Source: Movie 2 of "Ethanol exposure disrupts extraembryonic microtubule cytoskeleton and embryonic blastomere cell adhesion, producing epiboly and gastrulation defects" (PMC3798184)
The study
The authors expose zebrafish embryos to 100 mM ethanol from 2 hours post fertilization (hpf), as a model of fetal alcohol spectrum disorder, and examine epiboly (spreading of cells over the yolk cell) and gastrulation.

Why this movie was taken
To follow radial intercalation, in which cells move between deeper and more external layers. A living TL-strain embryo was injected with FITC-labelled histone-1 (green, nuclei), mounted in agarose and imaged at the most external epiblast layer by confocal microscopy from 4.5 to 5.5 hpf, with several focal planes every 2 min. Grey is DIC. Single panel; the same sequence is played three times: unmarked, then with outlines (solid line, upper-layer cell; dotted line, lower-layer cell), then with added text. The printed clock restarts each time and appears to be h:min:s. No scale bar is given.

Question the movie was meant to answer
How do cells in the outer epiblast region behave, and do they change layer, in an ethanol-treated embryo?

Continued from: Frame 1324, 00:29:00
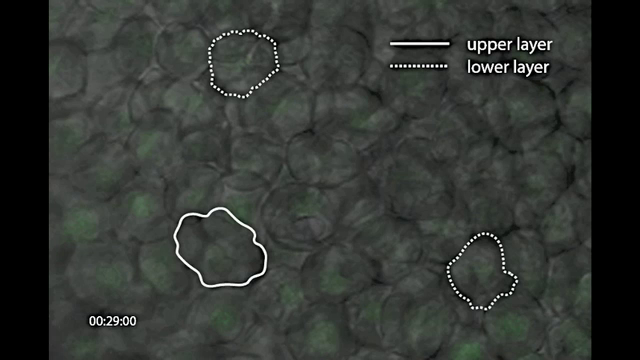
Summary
Zebrafish deep cells thin the blastoderm by radial intercalation, which depends on regulated adhesion such as E-cadherin. Here entry into the outer layer was possible but often reversible. By the authors' layer calls, the middle cell gained an upper edge at 00:03:00, was lower by 00:04:00, then entered on a second attempt (00:08:00 to 00:10:00) and stayed upper, apart from a brief dip at 00:12:00, until its outline ended after 00:19:00. The third cell stayed upper to 00:29:00 despite constant reshaping. The top-left cell wavered between layers and probably divided at 00:18:00 to 00:19:00. The fourth cell was about half inserted from 00:17:00 to 00:20:00 but wholly lower from 00:21:00. The fifth was wholly upper only at 00:24:00. Several neighbours also divided: two near the bottom (00:08:00 to 00:10:00), and the long-tracked and central cells (00:26:00 to 00:27:00). The clock probably understates elapsed time: 30 time points at the stated two-minute interval span 58 minutes, matching the stated hour, so durations are probably double.

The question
The movie answers this partly. Outer epiblast cells do change layer, in both directions and sometimes repeatedly. Outward entry is shown by the middle cell (00:07:00 to 00:10:00); loss of position is clearest in the fourth cell (half upper at 00:20:00, wholly lower at 00:21:00 and 00:29:00) and the fifth (00:24:00 to 00:25:00). The third cell shows that retention is still possible. In the matching control movie, all four outlined cells became wholly upper, at printed minutes 12, 14, 17 and 22, and none dropped back while outlined, although some first had shifting lower-layer edges. Frequent reversal is thus a difference from the control, and resembles E-cadherin loss, in which cells intercalate but move back [PMC8699034, PMC2700972]. But three-dimensional tracking of untreated embryos finds upward and downward intercalations about equally common [PMC3744077], so a downward move is not abnormal by itself. With one embryo each, a few cells chosen by the authors, and layer calls that cannot be checked in one displayed plane, an ethanol effect is suggested rather than shown. Weak adhesion remains a hypothesis.

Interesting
First, the top-left cell probably divided while straddling layers: a metaphase-like bar at 00:15:00 to 00:17:00, then separated histone-1 masses at 00:18:00. Rounding may loosen contacts and let daughters settle in different layers. I am fairly confident of division, not of daughter position. Three-dimensional tracking with a membrane marker, with and without blocked mitosis, would test this.

Second, short-lived bumps accompany probing, such as the middle cell's projection at 00:10:00, gone by 00:11:00. Outlined cells here are also more lobed than in the control: the median share of the convex envelope filled is 0.95 against 0.98 there (about 50 hand-drawn outlines each). The bumps could be blebs or actin-driven protrusions that fail to anchor. Confidence is moderate that they are real, low on type. Faster imaging of membrane, actin and E-cadherin would distinguish them.

Third, crowding may contribute to exit, as a notch and crease mark the fourth cell just before it drops out. Confidence is low; the pale neighbours beside the fifth cell switch between one and two outlines throughout, so their apparent spreading at 00:23:00 is weak evidence. Volumetric tracking, plus mosaic restoration of E-cadherin, could separate crowding from weak adhesion.

